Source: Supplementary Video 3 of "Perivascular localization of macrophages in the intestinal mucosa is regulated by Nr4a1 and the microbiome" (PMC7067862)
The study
The authors image the intestine of living, anaesthetised mice by spinning-disc confocal microscopy. They study macrophages near blood vessels, and what gut bacteria and monocyte-to-macrophage conversion do in barrier function and repair after injury.

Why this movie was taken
It belongs to the vascular permeability test at a healing wound. A small burn was made on the outer surface of the colon with a heated needle, and the injury area was imaged 4 days later. Left panel: control mouse. Right panel: Abx mouse, given a broad-spectrum antibiotic mixture in drinking water to deplete gut bacteria. Blue: CD31 antibody, marking blood vessels. Red: TRITC-albumin, a fluorescent protein tracer. By the methods, it was injected intravenously about 1 min after imaging began and filmed for 5 min more. A clock is printed at the right panel's upper corner. The scale bar has no printed value (50 µm in the matching figure). Exact mouse genotype is not stated; any other colours are unlabelled.

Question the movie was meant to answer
After injection, where does the albumin tracer appear over time in the injury area, and does this differ between control and antibiotic-treated mice?

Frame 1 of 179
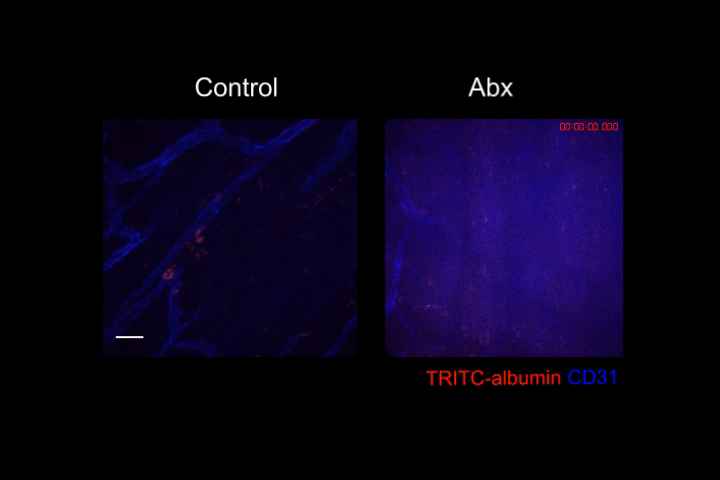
Four days after a small burn, the colon wall is being asked whether its repairing vessels can hold protein in the blood. Endothelial cells line these vessels, and their junctions normally keep most albumin in the plasma, which helps retain water in the circulation. Injury loosens this barrier. In other work, conversion of monocytes into CX3CR1-positive macrophages after intestinal injury depends on gut bacteria and aids repair (PMC8674319), although after stroke, macrophages at brain borders promote leakage (PMC6083589). Intravenous TRITC-albumin should therefore fill perfused vessels, then stay inside if they are sealed or spread into the tissue if they leak. The comparison tests whether losing gut bacteria, and perhaps the macrophages that depend on them, weakens that seal.

The clock reads zero, so by the protocol the tracer has not been injected, and no vessel lumen is filled with it. In the control, CD31 outlines long, branching vessels bordering tissue with little labelling. Clumps already glow in the tracer channel beside the central vessel and at its branch point; they are probably autofluorescent cells or debris, possibly macrophages with ingested material, and cannot be counted as leak. In the Abx mouse, CD31 resolves vessels mainly along one edge. The rest has a diffuse haze, probably scattered or nonspecific background, so missing outlines there do not prove missing vessels. Leakage must be judged as a rise above these baselines.

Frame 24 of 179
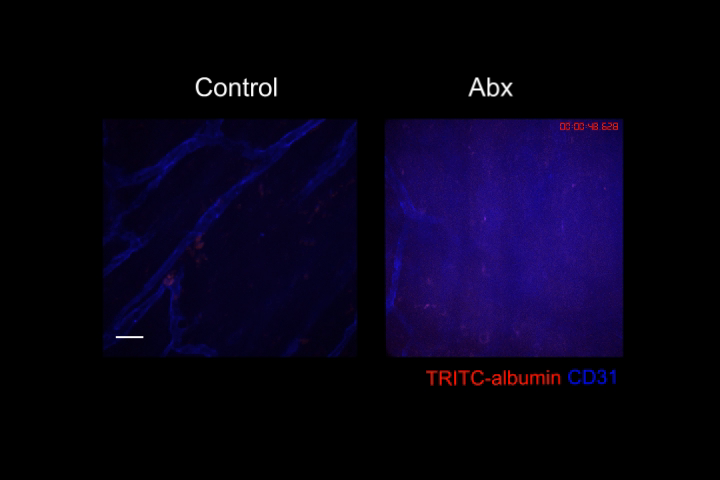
Neither wound has yet received visible tracer. At 48.6 s no vessel lumen has filled and the tissue between vessels has not brightened, as expected before an injection planned at about one minute. This gives each mouse a steady baseline, so a later rise can be attributed to albumin arriving in the blood.

The glowing clumps beside the control's central vessel and branch point keep their arrangement and fade slightly, and the faint tracer-channel background in the Abx tissue also dims. Fading without any supply fits autofluorescence that is probably bleaching, and argues against albumin collecting there. The clumps stay beside the vessel, but under a minute is too short to tell resident macrophages from debris. The control vessels and clumps shift slightly together, which probably reflects gut or breathing movement rather than cell migration. Barrier function remains untested in both mice.

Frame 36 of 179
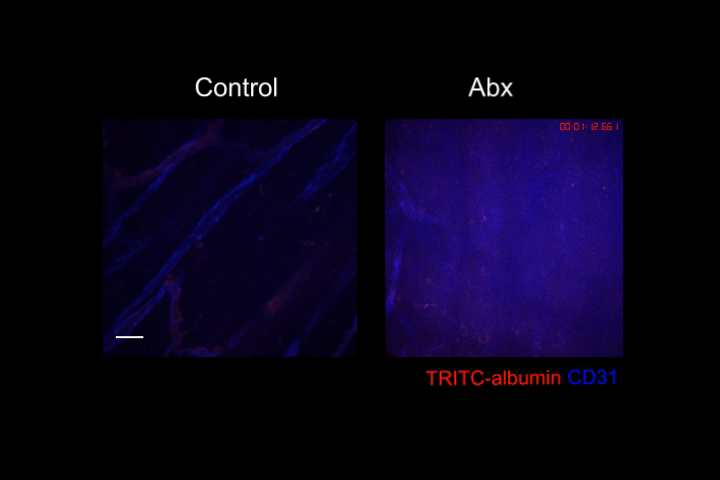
Albumin has reached the control wound's circulation. Between about 1:06 and 1:13, TRITC-albumin appears along the upper vessel and in the side branch below the central vessel's branch point. Such rapid filling along existing vessels fits plasma carried by blood flow, rather than slow diffusion through tissue, and shows that these vessels are perfused four days after the burn. A blurred band of tracer also appears in the weakly labelled tissue across from the central vessel. Its elongated shape, parallel to nearby vessels, suggests a lumen slightly out of focus rather than a leak.

Much of the central vessel remains largely unfilled, perhaps because it receives blood later or carries little flow. The surrounding tissue stays dark, but seconds are too few to judge the seal. The clumps dim abruptly as the vessel outlines change, so this drop probably reflects a shift in tissue depth rather than bleaching.

No Abx vessel has filled visibly. Separate injections could explain this delay, so it says nothing yet about permeability.

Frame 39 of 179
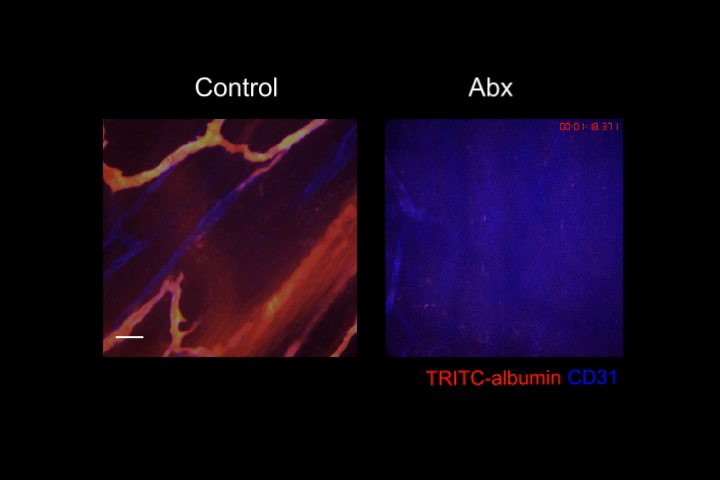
Albumin now fills much of the control wound's circulation within six seconds. The upper vessel, the side branch and vessels along the far margin brighten sharply, so these lumens carry flowing plasma. Most of the central vessel and several neighbours stay CD31-positive but unfilled, even where the brightly filled side branch meets the central vessel. They may be poorly perfused or cut off after injury, or may be lymphatics, which can also express CD31. The branch's short, pointed projections could be sprouts or narrow connections leaving the focal plane.

The earlier blurred band widens into a broad, streaked sheet. A large vessel below focus could produce this so quickly, but early leakage along tissue fibres remains possible, so my lumen interpretation is less secure. The weaker glow between vessels may also be out-of-focus plasma; continued outward spread would favour leakage.

The Abx wound still shows no tracer arrival, so its barrier remains untested.

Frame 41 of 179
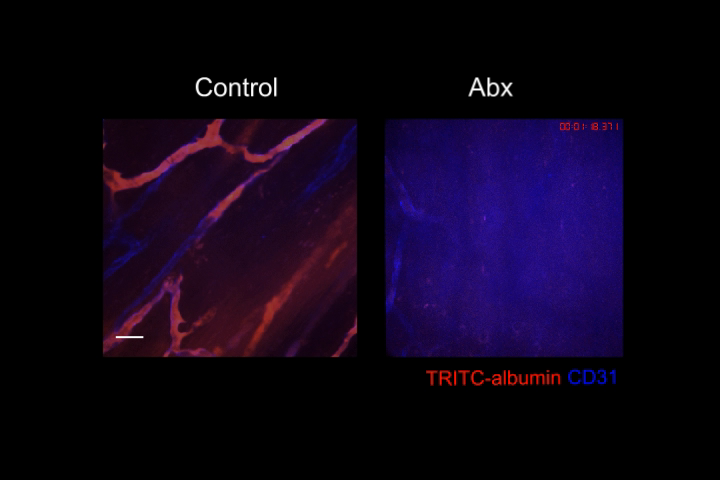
Plasma is now entering the control's central vessel late. TRITC-albumin fills its upper stretch between CD31-labelled walls and ends partway along, with the lower stretch still largely empty. This vessel is therefore connected to the circulation, which weakens my earlier suggestion that it was cut off or lymphatic. Sluggish flow or a partial obstruction probably delays its filling; nearby CD31-positive vessels remain empty.

The broad sheet fades and resolves into a narrower band and a separate short streak. Leaked protein would be unlikely to clear from tissue so quickly, so much of the sheet was probably plasma in deeper vessels, with a focus shift contributing. Other filled vessels dim too, consistent with the first concentrated bolus mixing into the blood. The tissue beside the central vessel dims by about a third with them but stays brighter than before injection. A glow that follows the plasma down within one step is probably mostly out-of-focus blood, so leakage is not evident yet.

The Abx view and its clock have not advanced, so they provide no new evidence and cannot time the control's change.

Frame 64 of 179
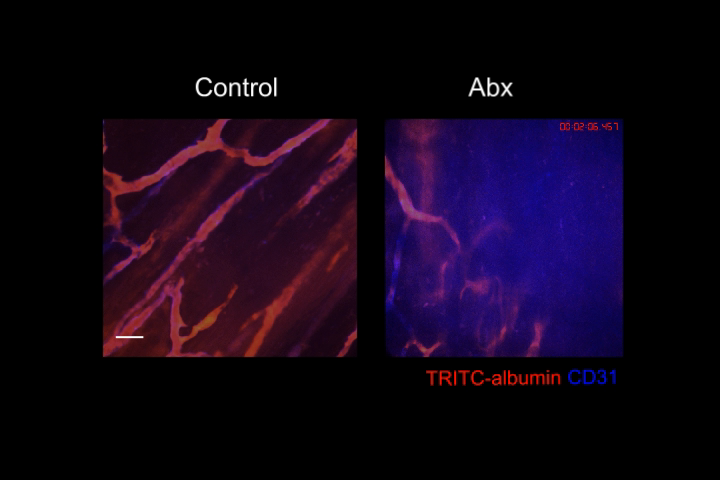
The antibiotic-treated wound is now perfused, so its barrier test has begun. TRITC-albumin enters the outer end of a branching vessel by 1:36, fills it by 1:43, then reaches curved, narrow vessels beyond it. Many of those had no clear CD31 outline, confirming that missing label did not mean missing vessels. A CD31-positive vessel at the edge stays unfilled, so it may be poorly perfused or lymphatic. A broad, blurred band appears a few seconds later. It could be plasma in a deeper vessel or early leakage, and the hazy glow around the fine loops is equally ambiguous. The tracer-channel background stepped down across the Abx view just before filling, so leakage must now be judged from that lower baseline.

In the control, plasma advances down the central vessel until its lumen is filled, while neighbouring vessels that had been empty fill in turn. This supports slow or delayed flow over permanent closure or lymphatic identity. A tapering branch also fills gradually to a narrow tip with little CD31 label; it may be a sprout with poor through-flow, though tracer entering a tissue track remains possible. Tissue between control vessels stays much dimmer than the lumens but brightens slowly, most beside the lower central vessel. Deeper vessels filling late or a slow leak could each explain that.

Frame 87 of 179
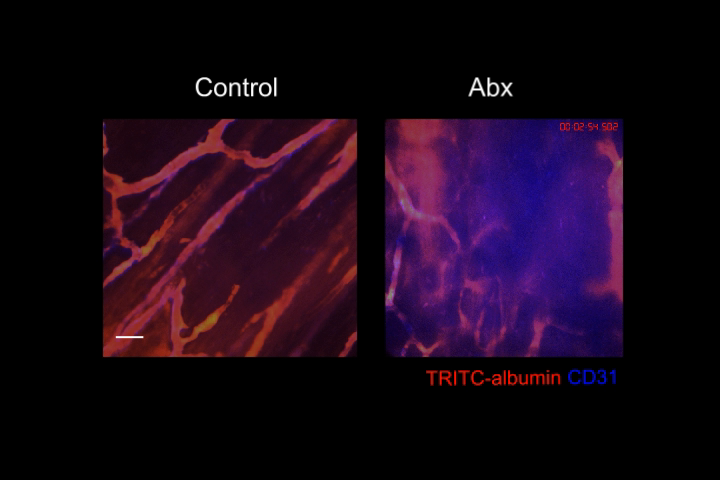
The barrier in the antibiotic-treated wound now looks leaky, whereas the control still holds most of its albumin. In the Abx mouse, the blurred band beside the branching vessel brightens steadily and broadens, until haze fills much of the tissue around that vessel and dims the contrast of its walls. A deeper vessel should fill and then level off, so this sustained outward spread favours albumin crossing loosened endothelial junctions, although out-of-focus plasma probably still contributes. A second broad band appears along the opposite margin from about 2:12. Its long inner border stays nearly fixed from 2:30 to 2:54, which favours a large vessel, but its lower end develops a soft sideways extension and the tissue beside it slowly brightens, so leakage may be starting there too.

The CD31-positive edge vessel that I thought might be lymphatic now fills, so it was a slowly perfused blood vessel.

In the control, tracer advances from a side branch into a previously dark vessel. Its dark gaps are probably blood cells excluding tracer in slow flow. Tissue between vessels stays well below the lumens, although the area around the lower central vessel keeps brightening slowly.

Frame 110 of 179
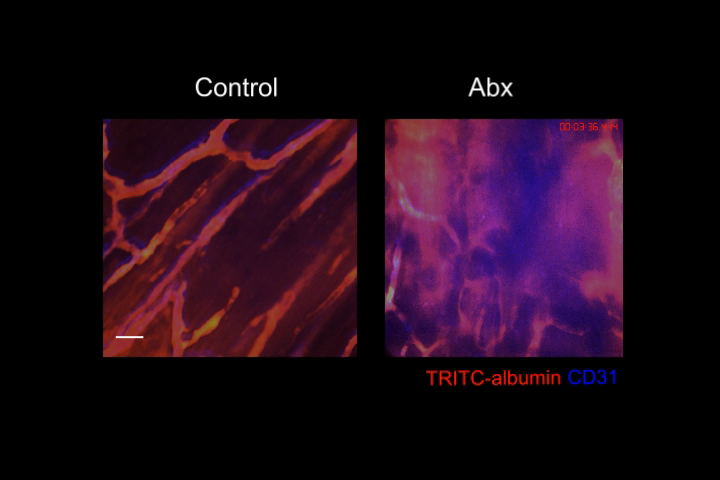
Albumin is now escaping into the antibiotic-treated wound on both sides of the field. From 2:54 to 3:36 the haze around the branching vessel intensifies, and a wide stretch of tissue beside the opposite margin brightens almost together, leaving a darker strip between them. The strongly tracer-filled area grows from about 14% to 40% of the view. The margin band that I had left open is probably a large vessel, and the haze that now overruns its border is mainly leaked albumin. Brightening this broad and quick, rather than one sharp front, probably reflects many leak sites, perhaps including some below focus, with escaping fluid carrying albumin as well as diffusion, though out-of-focus light adds to it. Rounded dark islands remain between bright strands near the fine loops; they may be cells or dense matrix that albumin has not entered.

The control's vessels received tracer earlier by the clock, yet their edges stay sharp and its strongly filled area barely grows, so longer exposure does not explain the difference. The slow vessel with dark gaps brightens but stays segmented, consistent with blood cells in sluggish flow. A second slow vessel, near the far margin, also fills further as a thin, gapped column.

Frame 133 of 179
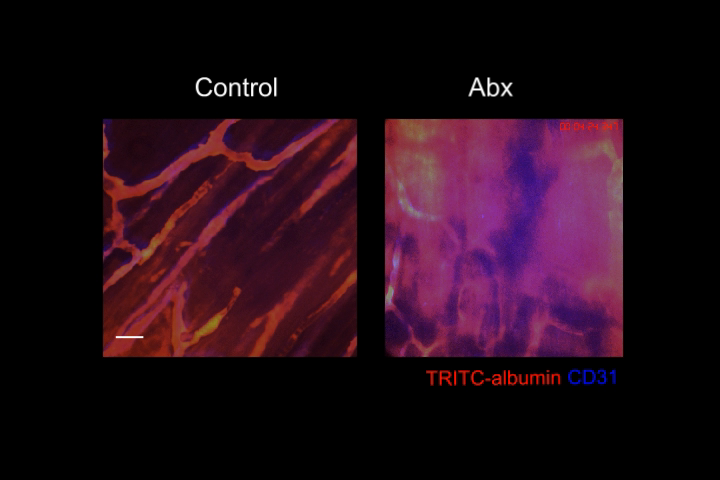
Albumin keeps leaving the blood in the antibiotic-treated wound, and the two leaked pools now nearly meet. From 3:36 to 4:24 the tracer-poor strip between them narrows, mostly in the first half of the interval, and strongly filled tissue grows from about 40% to 70% of the view. This slowing fits diffusion and fluid flow weakening as the protein gradient flattens. Tissue toward the opposite margin becomes almost evenly bright and hides vessel outlines, so loosened junctions are probably still supplying protein faster than it can be cleared.

The leak is uneven. Fine loops carry tracer yet still border dark tissue, so much of the albumin probably escapes from larger vessels, perhaps venules, although dense matrix or packed cells could also exclude it.

The control's vessels keep sharp edges, but its tissue is not perfectly dark. Haze around the lower central vessel has more than doubled since 1:18 while the lumens held steady after their early filling, which fits a slow local leak or deeper vessels filling late. In its slow vessel, the dark gaps rearrange, strengthening the view that they are blood cells in sluggish flow.

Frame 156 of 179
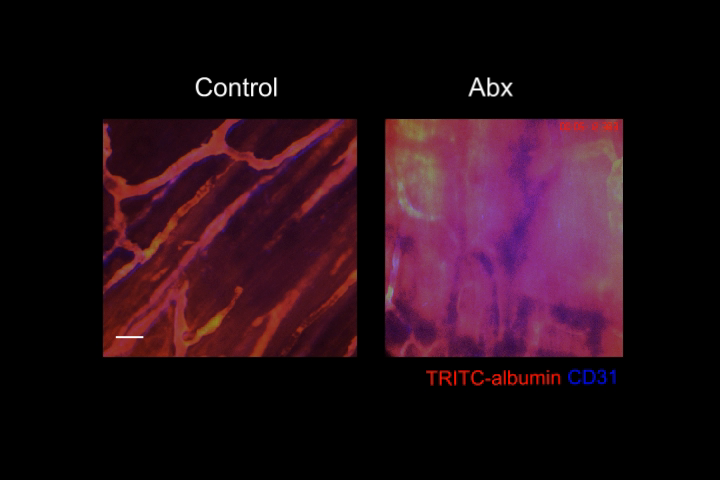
Albumin in the antibiotic-treated wound is now filling the last tracer-poor tissue, so the two leaked pools are merging. From 4:24 to 5:12, the strip between them narrows steadily and brightens within, most completely at its upper end. Leakage and spread therefore continue despite the earlier slowing.

Much of the dark tissue around the fine loops and beside the edge vessel also fills, and the loops stand out less as tracer outside them approaches the brightness of their lumens. This weakens my suggestion that dense matrix or packed cells exclude albumin there; most of that tissue was probably just reached late, by the spreading pool or by slower leakage from the loops. A few dark patches near the lower margin keep their borders, so they may be compact cells or matrix, but they are brightening too; tracer may be entering slowly or glowing above and below them.

The control's vessels hold their sharp edges. Its tapering branch still ends in a confined, rounded tip with no spreading halo, which favours a closed sprout over a tissue track.

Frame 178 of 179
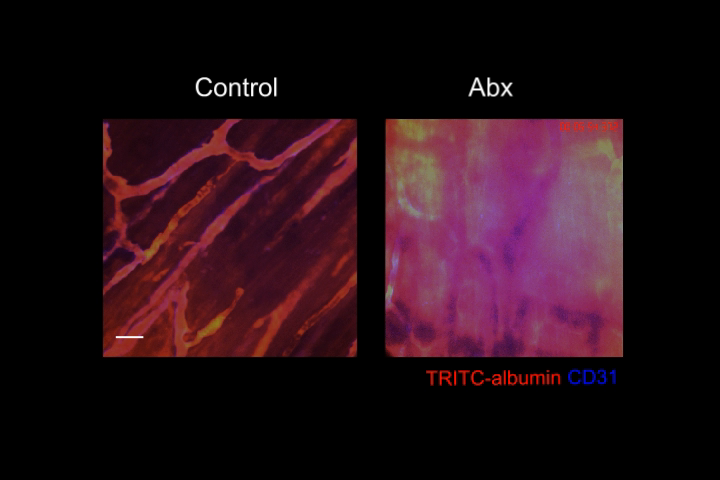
Albumin has now joined the two leaked pools in the antibiotic-treated wound. From 5:12 to 5:54, the tracer-poor strip fills steadily from its upper end, leaving a small, fading remnant beside the fine loops. The dark rims around those loops also thin and soften, supporting late filling over exclusion. With so little contrast left between vessels and tissue, the protein gradient that helps hold water in the blood is probably weakened, favouring oedema, though out-of-focus light exaggerates the match.

Rounded patches near the lower margin remain darkest, but they keep brightening and shrinking, so slow entry now explains most of them; compact cells or matrix may still delay albumin there.

The control's vessels keep sharp edges nearly five minutes after filling began. Its darkest tissue has nearly doubled in tracer signal since the first pass but stays at about a third of the brightness of the lumens, so a small leak is possible beside out-of-focus plasma. In these two wounds, the seal largely holds in the mouse with gut bacteria and fails in the antibiotic-treated one. Macrophages are not identified here, so their part in that failure remains an inference.

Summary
Endothelial junctions normally keep most albumin in the plasma, helping to hold water in the circulation. Four days after a colon burn, this movie tests that seal. Neither wound contains injected tracer at the start. In the control, TRITC-albumin appears between about 1:06 and 1:13 and fills several vessels by 1:18. The central vessel and its neighbours fill later, so perfusion is uneven. Vessel edges stay sharp to 5:54, but the tissue between them brightens slowly, most around the lower central vessel, which fits a small leak or deeper vessels filling late.

In the Abx wound, tracer arrives by 1:36 and outlines a branching vessel by 1:43 and fine loops by about 2:12. Haze broadens beside the branching vessel, and a large vessel probably fills along the opposite margin from 2:12. A wide stretch of tissue beside that margin then brightens almost together between 2:54 and 3:36. The two pools nearly meet by 4:24 and have joined by 5:54. Diffusion and escaping fluid probably spread the albumin together. Such leakage would weaken the protein gradient and favour oedema, although swelling itself is not visible.

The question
In the control, albumin stays mainly within vessels; in the antibiotic-treated mouse, it enters vessels and then spreads through most of the tissue. From 2:54 to 5:54, the strongly tracer-filled area, vessels included, goes from about 18% to 23% of the control view and from about 14% to 95% of the Abx view. Frames 1, 39 and 46 give the Abx baseline, which steps down between the last two before tracer arrives; frame 64 shows early vessel filling, and frames 87 to 178 the spread. The control stays largely contained in the same late frames despite apparently earlier filling. The movie answers clearly where most tracer goes in these two wounds, but only partly whether antibiotics cause the difference. It shows one field per mouse, and dose, wound severity, depth, display range and out-of-focus light could contribute. It does not identify macrophages or test their role. In other work, macrophage replacement after intestinal injury depends on gut bacteria (PMC8674319), which makes such a role plausible.

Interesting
The control's tapering branch brightens for about three minutes, to roughly twice the signal of most other vessels, and ends in a rounded tip. It may be a blind sprout into which plasma seeps with few red cells, leaving more tracer per volume. Retained first-pass plasma alone would not explain so long a rise. I am moderately confident of poor through-flow but less sure of a sprout, because an unlabelled signal could add brightness. Three-dimensional imaging with tracked blood cells and endothelial tip-cell markers would test this.

A nearby slow vessel contains dark gaps that rearrange, probably blood cells in sluggish plasma, and a second gapped vessel fills late near the far margin. Uneven flow could limit oxygen delivery to the repair even where the seal holds. I am fairly confident; labelled red cells, leukocytes and platelets would separate slow flow from small clots.

Abx haze spreads first from areas near larger vessels, while tissue around perfused fine loops fills late. Some firm-edged patches stay darker but keep brightening. Venules may leak most, and compact cells or matrix may slow albumin. Confidence is low to moderate, because depth could mislead. Depth-resolved tracer imaging with venule, VE-cadherin, cell and collagen labels would test both ideas.

